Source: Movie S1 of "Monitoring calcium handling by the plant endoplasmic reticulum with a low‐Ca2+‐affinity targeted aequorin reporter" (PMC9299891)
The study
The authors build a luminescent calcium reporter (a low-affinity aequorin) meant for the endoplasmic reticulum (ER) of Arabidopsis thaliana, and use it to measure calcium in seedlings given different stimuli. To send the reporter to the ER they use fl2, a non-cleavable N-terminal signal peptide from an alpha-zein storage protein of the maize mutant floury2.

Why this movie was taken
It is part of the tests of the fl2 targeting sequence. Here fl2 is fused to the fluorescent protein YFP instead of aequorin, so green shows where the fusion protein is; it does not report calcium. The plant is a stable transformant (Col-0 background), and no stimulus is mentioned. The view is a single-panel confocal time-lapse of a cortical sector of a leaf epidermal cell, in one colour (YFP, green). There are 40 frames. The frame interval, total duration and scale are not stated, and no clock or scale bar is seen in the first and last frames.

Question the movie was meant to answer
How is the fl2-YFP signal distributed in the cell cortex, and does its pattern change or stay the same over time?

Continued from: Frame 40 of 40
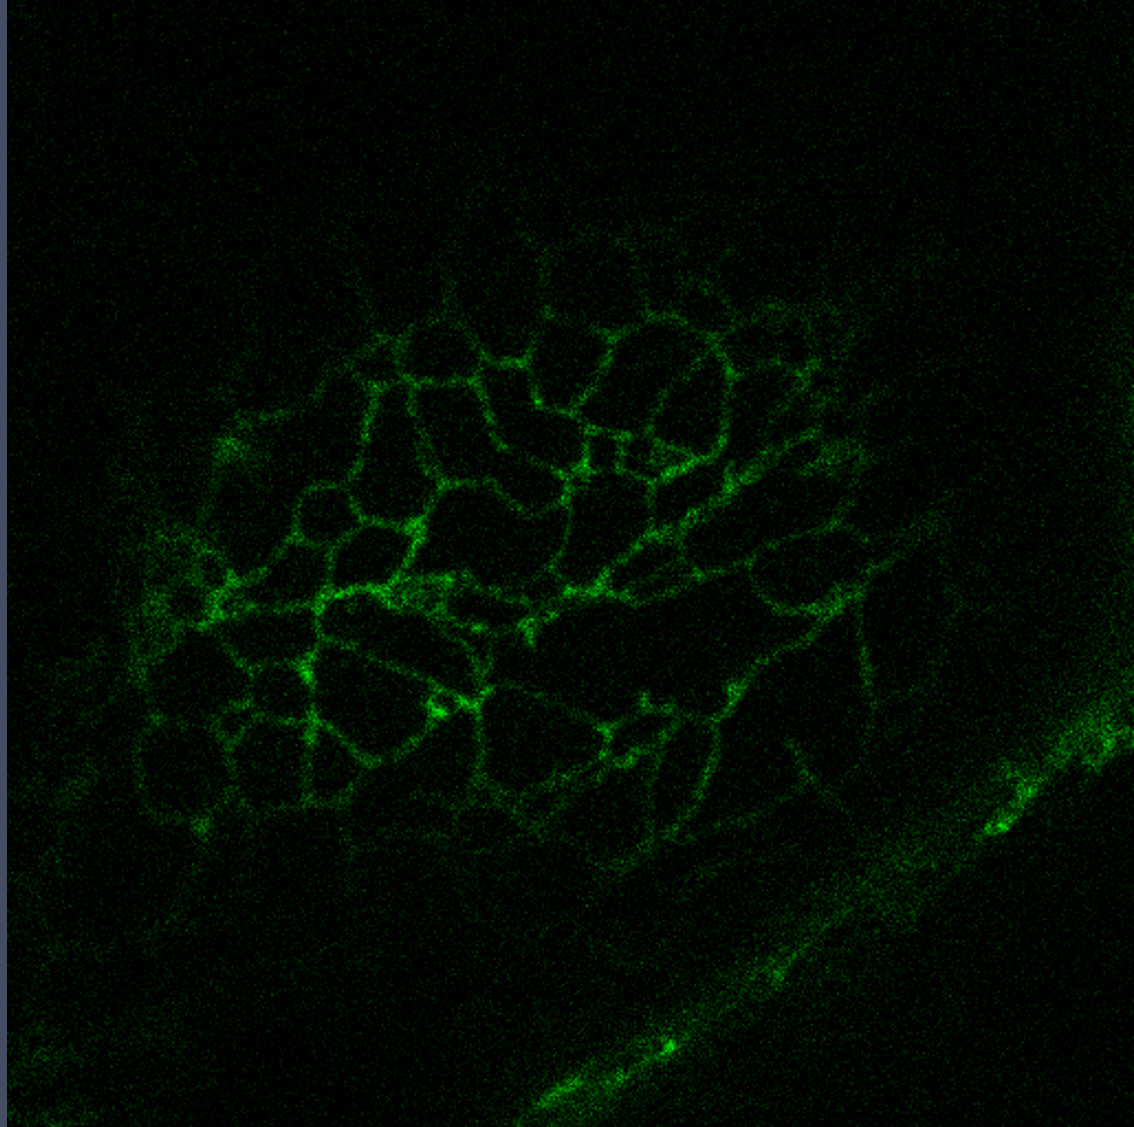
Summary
The cortical ER keeps a lasting framework while it moves membrane through it and changes its local connections. Throughout frames 1–40, tubules joined at three-way junctions enclose many of the same polygons. In the central band, the membrane reservoir moves mainly one way. It sits at the node and bridges to the neighbouring loop by frame 8, shifts to the opposite side of the node by frame 10, packs at the next bright junction by frame 28, and forms a bar still farther along by frame 38, which thins by frame 40. The signal around the original node falls by about a third after frame 8 and does not recover. At the band's far end, a sheet-like patch also slides outward between frames 10 and 13.

The network also rewires. A junction slides by frame 15; a strand parts at frame 18 and is traceable again by frame 20. A tubule appears in a large outer polygon by frame 28, spans it by about frame 32, and then shifts its original base along the border until frame 38. A thin tubule beside the node brightens by frame 13 but is linked from the opening frames.

In other plant cells, actin and myosin XI drive such growth, sliding and sheet–tubule conversion (PMC4033215), and RHD3-type proteins fuse tubules (PMC3866526); none is labelled here. Without a frame interval, no rates can be given.

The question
The movie answers this clearly for pattern, and partly for ER identity. fl2-YFP lies in a continuous polygonal network with small sheet-like patches, the typical form of cortical ER, at frames 1, 8, 15, 28 and 40. The overall pattern stays the same while its parts change: neighbouring frames correlate at 0.81–0.86, but the match to frame 1 falls to about 0.6. No large or growing protein-body-like aggregates appear, although small bright points persist and one small spot stands apart from the network in frames 22–27. A single cortical plane cannot exclude bodies deeper in the cell. With no second ER marker and no untargeted control, ER identity rests on shape and movement, and whether YFP faces the lumen is not tested.

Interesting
First, some ER points hardly move. A short free-ended tubule stays in every frame, its tip shifting by about one tubule width. A compact bright junction near the band's far end and two bright spots in the peripheral strip also persist. They may be ER–plasma membrane contacts, or plasmodesmata for the spots; small fusion-protein accumulations are also possible. Lasting blind-ended tubules are known in leaf cells when myosin is impaired (PMC5216105). Persistence is fairly certain, identity is not. VAP27 or SYT1 markers, a plasmodesmal marker and photobleaching would test this.

Second, a small spot gathers on a strand at frames 20–21, lies alone inside a polygon in frames 22–27 and is back on the border at frame 28. Its separation is clear; whether it is a tubule tip, an ER-derived body or a Golgi stack is not. A Golgi marker and timed z-stacks would decide.

Third, the reservoir's one-way shift suggests steady pull along one actin track, and the outer tubule's sliding base suggests that new junctions stay mobile. Confidence is moderate for the shift and lower for the cause. Actin co-imaging, latrunculin or myosin xi mutants, and rhd3 mutants with photobleaching across the new junction would help.

